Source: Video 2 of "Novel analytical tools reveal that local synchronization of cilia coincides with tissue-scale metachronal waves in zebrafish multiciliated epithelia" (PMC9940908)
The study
The authors film beating motile cilia in the nose of 4-day-old zebrafish larvae, a cup about 50 µm across with multiciliated cells at its rim, and develop Fourier-based image analysis to measure how the cilia coordinate.

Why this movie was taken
It demonstrates the phase analysis on one 30 s recording. It is a computed map, not a raw image. In this type of recording, paralysed larvae are filmed by transmitted light at about 100 frames per second, with no fluorescent label. Neighbouring pixels with similar beat frequency are grouped into patches, and each pixel is coloured by its phase angle (position in the beat cycle) at its patch's main frequency; the colour scale is circular. White is area with no phase plotted; the analysis drops noise and small patches. Each frame analyses a 20 s sliding window; the timer gives the window's centre (10.01 to 10.81 s in the usable frames). No scale bar or colour key; left or right nose and genotype are not stated.

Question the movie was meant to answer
How is beat phase arranged across the ciliated tissue, and how, if at all, does that arrangement change with time?

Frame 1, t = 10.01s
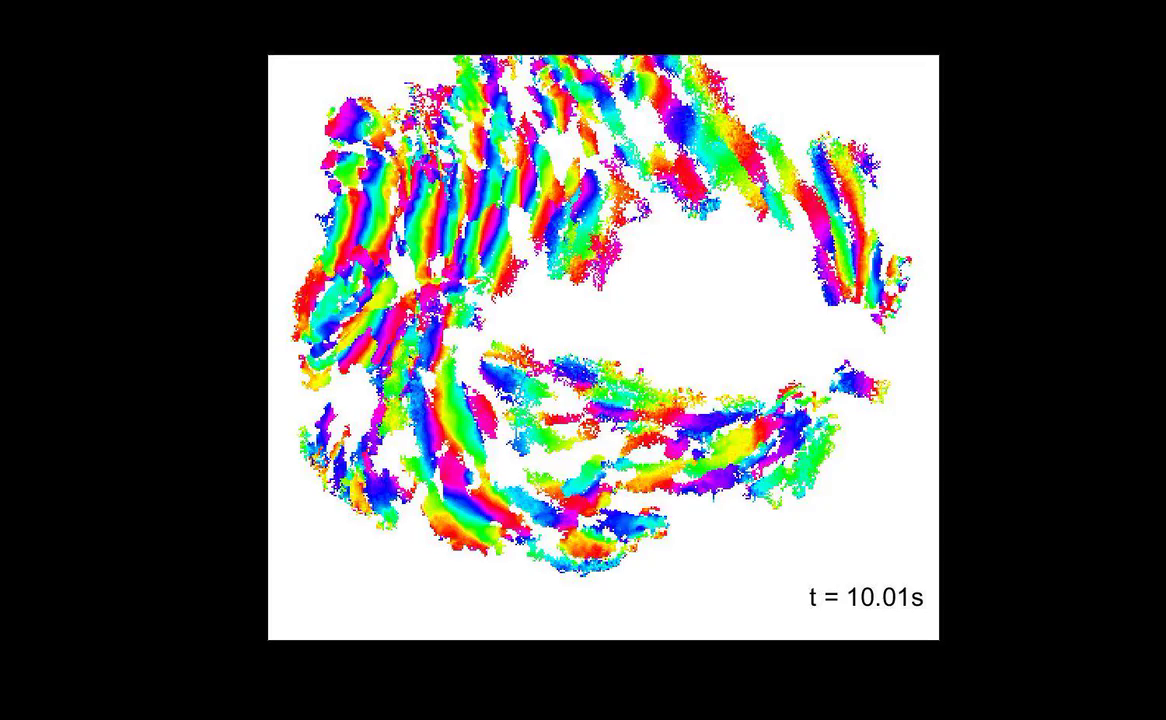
Multiciliated cells line the rim of the larval nasal pit, each bearing many motile cilia whose dynein motors bend them in repeated strokes. In zebrafish this beating is known to draw water through the pit, renewing odours over the sensory neurons on its floor. Each cilium keeps its own rhythm, but neighbours can pull one another into step, probably through the fluid and the cells anchoring them. The analysis asks how far such coordination extends and whether it is stable.

Beating is now locally ordered rather than synchronous or random. The active tissue forms an incomplete ring around a centre with no plotted beat, and along the broad flank phase runs smoothly through its whole cycle, repeating in near-parallel bands, as expected of metachronal waves. Band orientation turns around the rim, and abrupt seams and gaps break the order, so there is no single wave across the nose. Some seams probably separate patches with different beat frequencies, between which phase cannot be compared directly.

Because each map draws on 20 s of beating, such smooth gradients suggest sustained local phase relations. One caution is that a cilium sweeping across several pixels could itself produce a short gradient, and one frame cannot give wave direction.

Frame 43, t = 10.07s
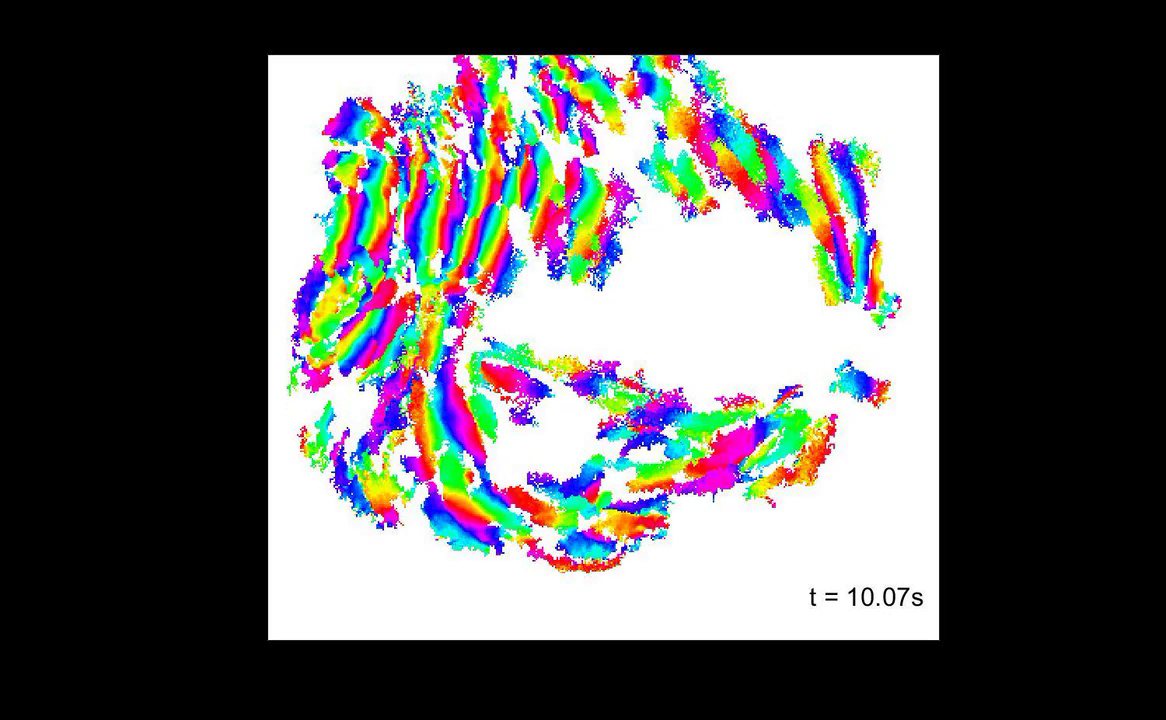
Cilia around the rim cycled at different rates while the spatial order of their phases held. Over these seven samples, each about 9 ms by the timer, the curved strip below the flank's seam advanced 0.35 of a cycle per sample, nearly repeating every three. The oblique bands beside it advanced about a quarter, while the main upper flank and the thinner arm's tip advanced nearly half, repeating after two. This supports the idea of patches with separate frequencies. Read literally, the timer would put the strip near 38 beats per second, above the roughly 20 reported for this pit (PMC8393663). Some lower-arm patches also stepped by more than half a cycle, which single frames at about 100 per second could not give. Each map probably skips camera frames, so only relative rates are firm.

The flank's bands kept their orientation and spacing, about 3 µm, while phase moved through them, as expected of travelling metachronal waves. Across the flank's persistent seam the gradient reverses, so waves on either side probably run in opposite senses. Neighbouring cells may differ in beat orientation or coupling there.

Small areas dropped out, probably at the analysis threshold. Because successive 20 s windows overlap almost completely, this persistence cannot show that coordination is stable from beat to beat.

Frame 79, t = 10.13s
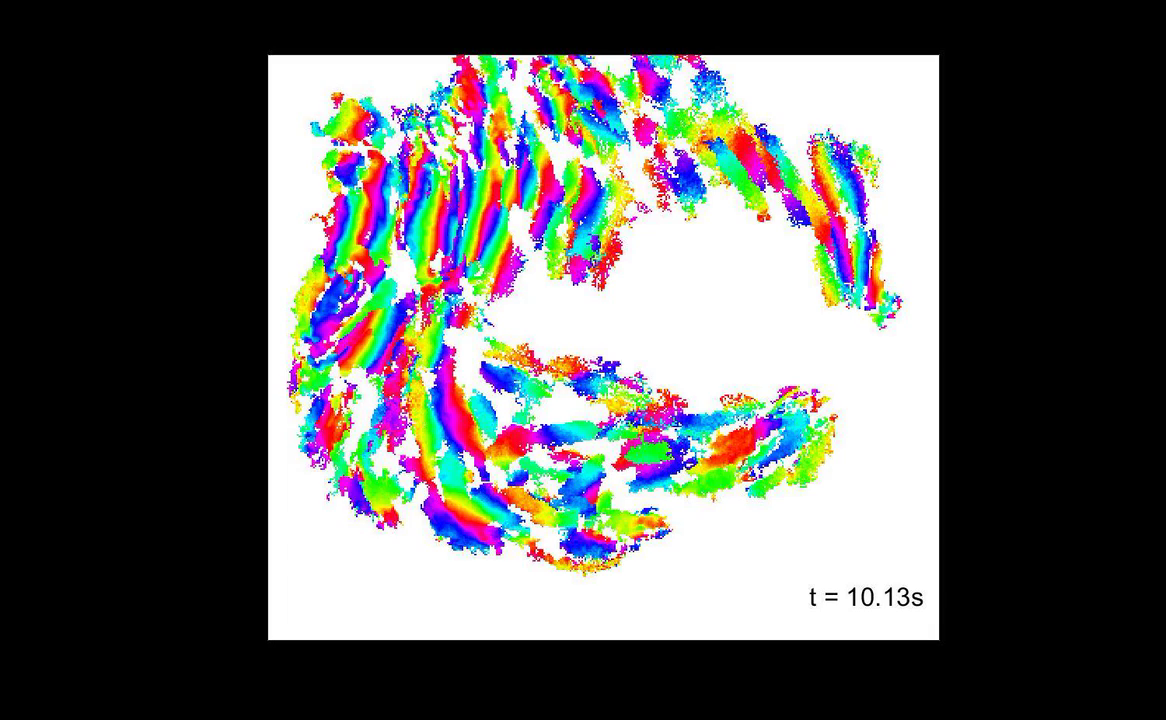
Neighbouring groups of cilia kept separate rhythms, so coordination around the rim is regional. Over six samples the curved strip below the flank's seam advanced 0.35 of a cycle each time, ending about a tenth ahead of two full cycles. The main upper flank kept its parallel bands but advanced nearly half a cycle per sample and ended about a sixth short of its start, while the outer part of that flank advanced only 0.41 and ended about half a cycle out. Cilia across the seam, and even within the flank, therefore probably differ in frequency. A small inner-edge patch beside the strip advanced about 0.6 per sample and repeated only after about five, although undersampling or a harmonic could mimic a separate rhythm. Coupling at these borders is probably too weak to override local differences in cilia or their orientation.

A coherent strip joined the inner lower arm, and an islet near its tip was lost. With nearly identical 20 s windows, these cilia probably kept beating while their patches crossed the analysis threshold, rather than being recruited or stopping.

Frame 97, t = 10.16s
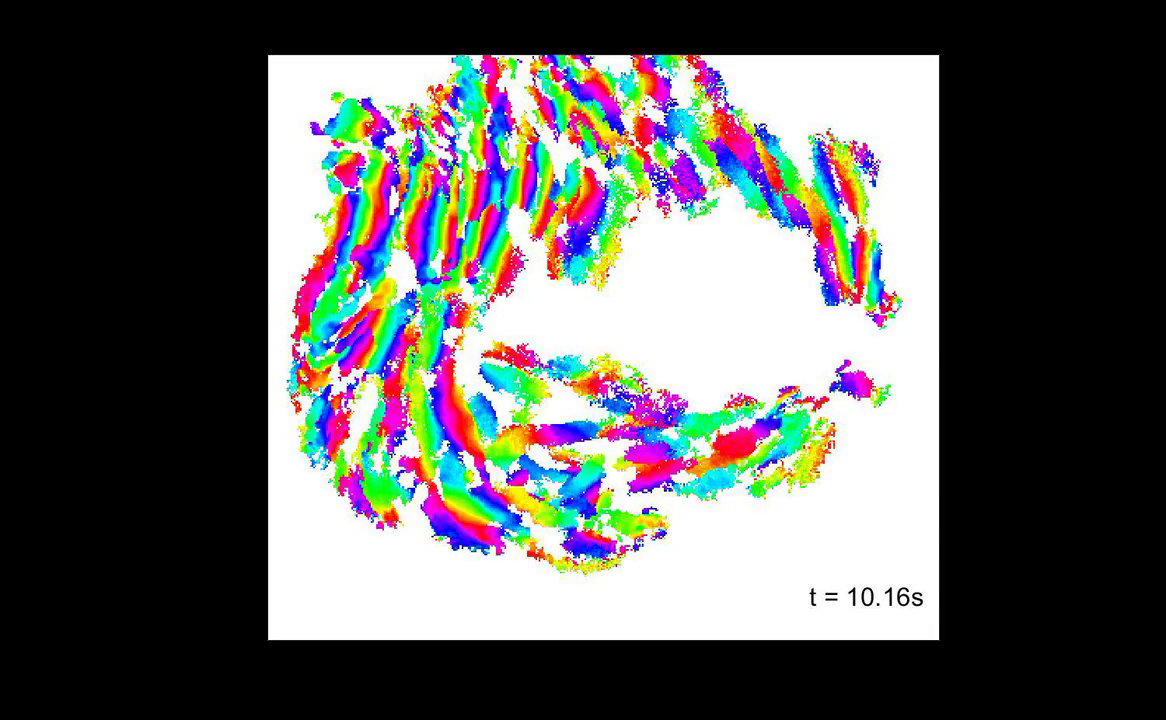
Groups of cilia around the rim kept cycling at different rates, and the boundary between regimes does not follow anatomy neatly. The curved strip below the flank's seam again returned to nearly its starting phase after three samples. In contrast, the outer tip of the thinner arm and the main upper flank flipped by nearly half a cycle at each sample, and the outer part of the upper flank advanced about 0.4. These cilia may truly beat faster, or the analysis may be tracking a harmonic of a slower, asymmetric stroke. Half-cycle steps also make the wave direction I inferred across the seam hard to confirm.

The lower arm's oval patch and tip flipped twice, then jumped together by nearly nine tenths of a cycle. Their bands stayed intact, so the analysis probably reassigned their shared frequency between windows; the cilia could hardly change so abruptly within a 20 s record.

The bands still kept their orientation and spacing within each region. The islet near the lower arm's tip returned and continued to cycle, so its cilia probably never stopped; this favours threshold crossing over recruitment.

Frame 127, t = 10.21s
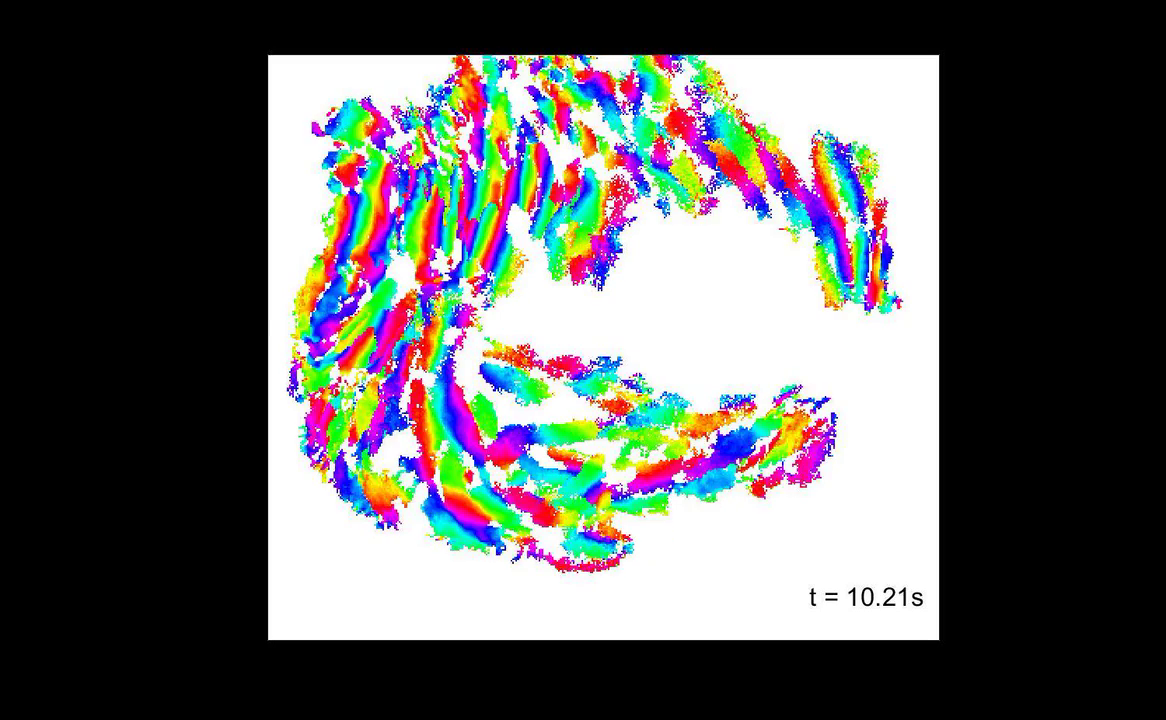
Neighbouring groups of cilia kept their own rhythms for another five samples, so the regional pattern looks less like flicker. The curved strip and the thin bottom edge returned close to their starting phase every three samples. So did the stretch of the thinner arm leading to its tip, far around the rim, which advanced by the same 0.35 of a cycle per sample. Matching frequency therefore need not mean these groups are coupled; they may simply share intrinsic beat properties. The outer lower flank advanced less, about 0.3, and lagged behind the strip.

The main upper flank and the oval patch in the lower arm again flipped by about half a cycle per sample, and a small inner-edge patch repeated only after five. A second harmonic of an asymmetric stroke remains a serious alternative for the half-cycle regions.

In the last two samples the lobe inside the upper flank and part of the thinner arm jumped by unequal amounts, probably because their main frequency was reassigned. Elsewhere the bands kept their orientation and spacing. The tip islet vanished after one sample, again probably a threshold effect rather than cilia stopping.

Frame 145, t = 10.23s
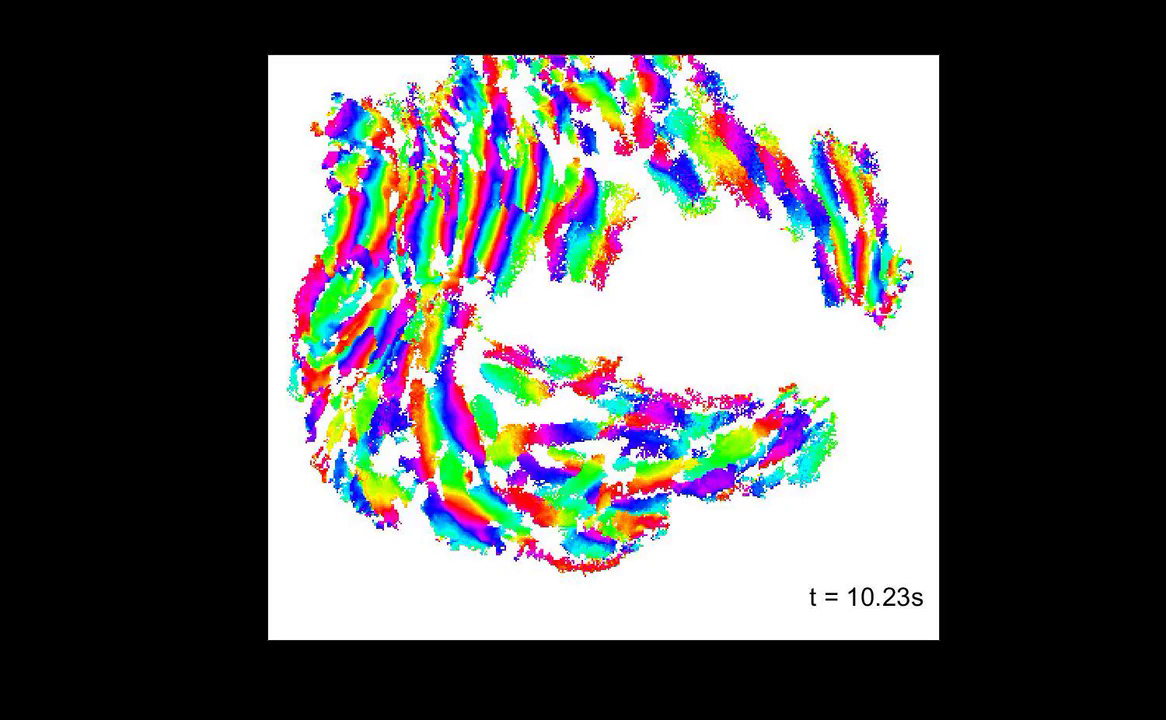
Cilia just below the flank's seam show a slower rhythm than their neighbours. In the oblique bands there, phase advanced by a quarter of a cycle or slightly more per sample and fell short of a full cycle after three. The adjoining curved strip and the bottom edge again advanced about a third and returned after three samples.

Across the seam, the main upper flank and the thinner arm's tip again flipped by about half a cycle, nearly twice the outer oblique bands' rate. This modestly favours the second-harmonic reading: those cilia may beat at the slower rate with asymmetric strokes. If so, each true metachronal wavelength there would span two of the plotted repeats.

Band orientation and spacing held within regions. Patches vanished along the upper inner rim while others appeared along the lower edge, probably threshold crossings rather than cilia stopping or starting. A band at the start of the lower arm changed from about 0.7 to about 0.76 of a cycle per sample, probably because a neighbouring frequency was chosen for it.

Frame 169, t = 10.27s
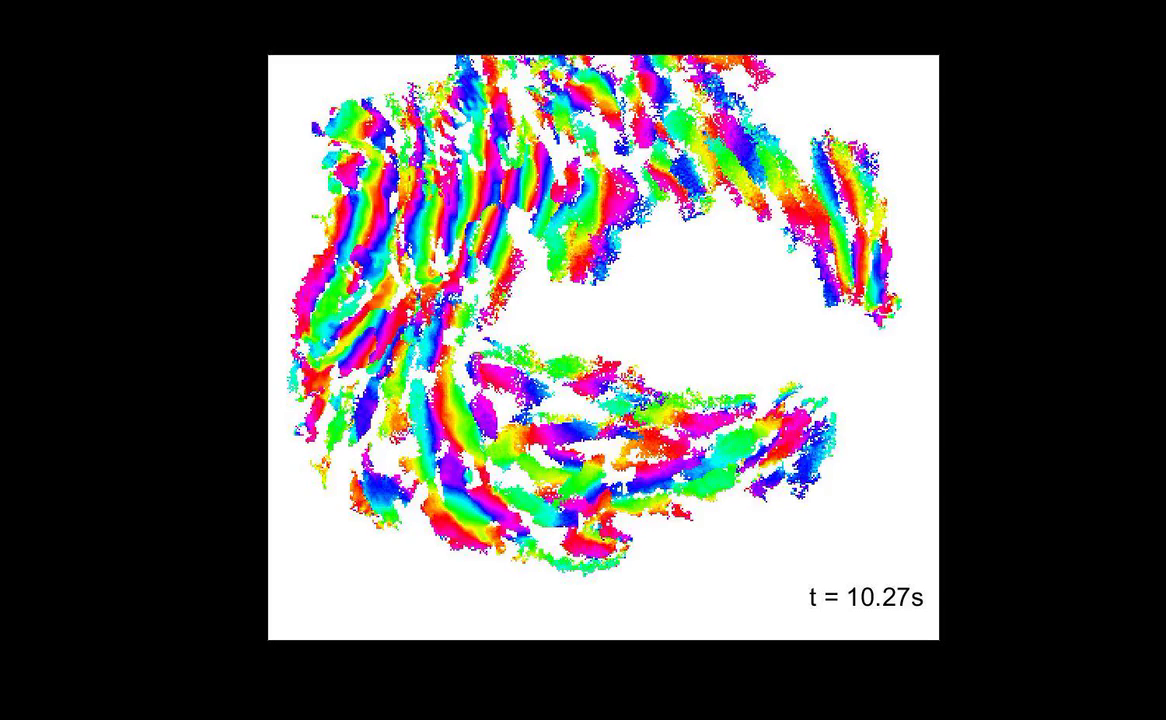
The cilia of the outer oblique bands below the seam completed one full cycle in these four samples, moving a quarter cycle at each step. The adjoining curved strip and bottom edge again nearly returned after three samples, so coordination still stops between close neighbours.

Small patches on the inner edge of the lower arm seemed to pass through the phases in the opposite order to the strip. A cilium does not run its beat backwards, so these probably stepped forward by more than half a cycle, about 0.6 in one patch and 0.75 in another. A companion map of what appears to be the same nose ranks its patches in nearly the order of these steps and places these two highest, which supports that reading. The 0.75 band steps about twice as far as the strip beside it, so a second harmonic of the strip's beat is plausible there.

The main upper flank flipped by nearly half a cycle and ended near its starting phase, fitting a doubled version of the oblique bands' rate. Its bands kept their orientation, while a gap opened on its inner side, probably as signal crossed the threshold.

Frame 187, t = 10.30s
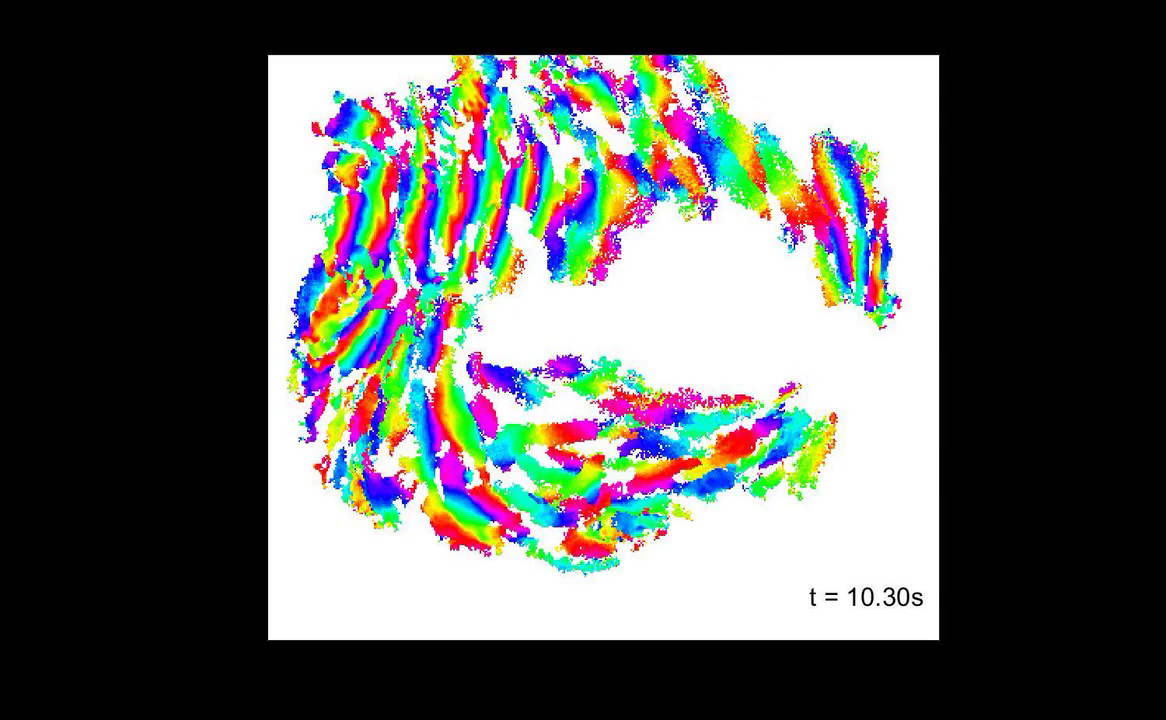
Groups of cilia around the rim kept beating at separate rates within a stable spatial order. The curved strip, the small lens-shaped patch beside it, the bottom edge and the far stretch leading to the thinner arm's tip all completed a cycle in three samples. The main upper flank, the arm's tip and the oval patch in the lower arm flipped by about half a cycle each time, ending roughly opposite to where they began.

Where the lower arm meets the strip, one band again stepped through phase in apparently reverse order, by about a quarter cycle, or three quarters forward. One-frame steps at 100 frames per second should not produce that, so the maps are probably spaced more coarsely than single frames. Absolute frequencies are therefore doubtful; the regional differences stand.

On the outer flank, a nested patch interrupts the parallel bands and has kept its layout since the first map. It advanced by a quarter cycle per sample with the flank's edge, so its cilia probably share that rhythm but beat with a different phase arrangement.

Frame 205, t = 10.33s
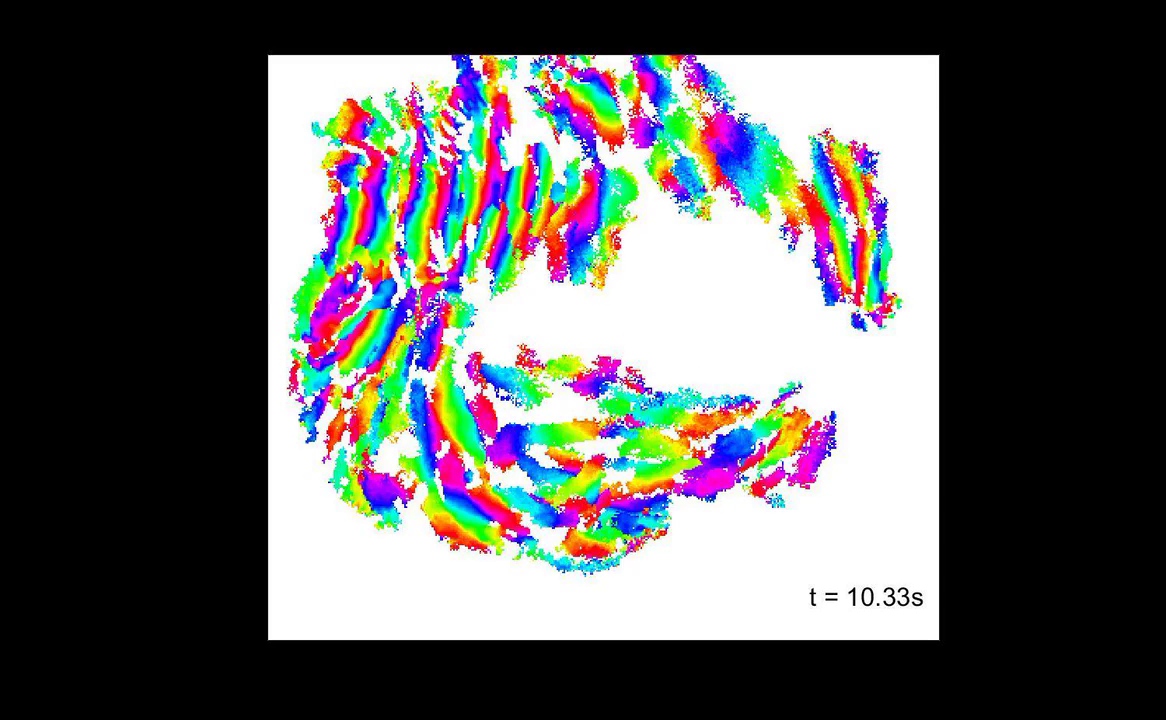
Cilia around the rim kept separate rhythms, and the boundaries run through tissue that looks continuous. In the thinner arm, the stretch leading to the tip completed a cycle in three samples, while the segment before it and the tip beyond it flipped by about half a cycle per sample. The rim therefore need not change rhythm gradually from end to end; coupling is probably local.

The nested patch on the outer flank persisted, advancing about a quarter cycle per sample like its outer edge and close to the oblique bands. Its cilia probably share their rhythm but differ in phase arrangement, so frequency grouping alone is unlikely to explain its edges.

The lobe inside the upper flank advanced about 0.4 cycle per sample, so it should not be lumped with the half-cycle flank. A patch bridged the gap between them while pixels between lobe and arm vanished, probably threshold crossings. Within regions, band spacing held.

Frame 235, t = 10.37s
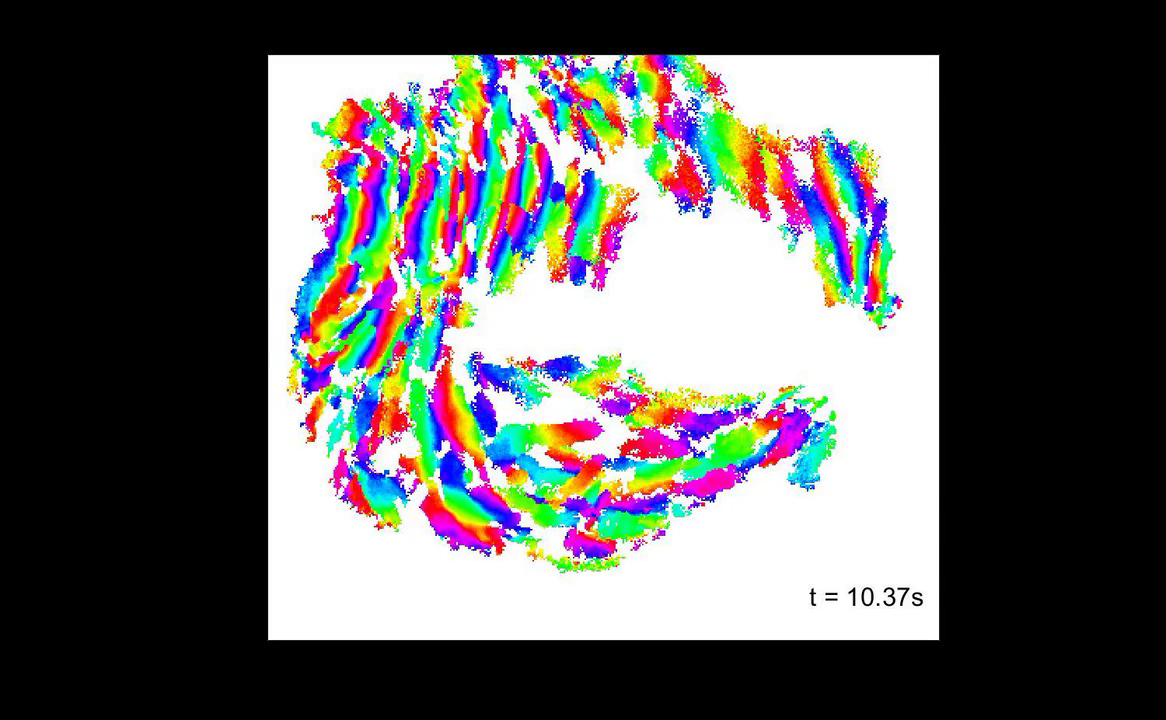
Groups of cilia kept slipping past one another in phase, so coordination holds within regions but not between them. Over five samples, the outer flank edge and its nested patch returned after four and ended about a quarter cycle ahead. The curved strip and bottom edge returned after three and ended about a quarter short. The lower arm's oval patch and far tip kept flipping by slightly more than half a cycle, ending about two thirds on from where they began. Phase-locked neighbours would not drift apart like this, so coupling across these borders is probably weak.

An inner-edge patch on the lower arm advanced about 0.6 per sample and recurred after five. This supports its separate rhythm, but its frequency remains ambiguous.

Patches briefly appeared in the gap between the two arms, then vanished. That gap may therefore hold cilia whose periodic signal is near threshold. In the last sample the lobe inside the upper flank jumped to a different phase layout, probably because its main frequency was reassigned. Elsewhere band orientation and spacing held, though overlapping windows favour such persistence.

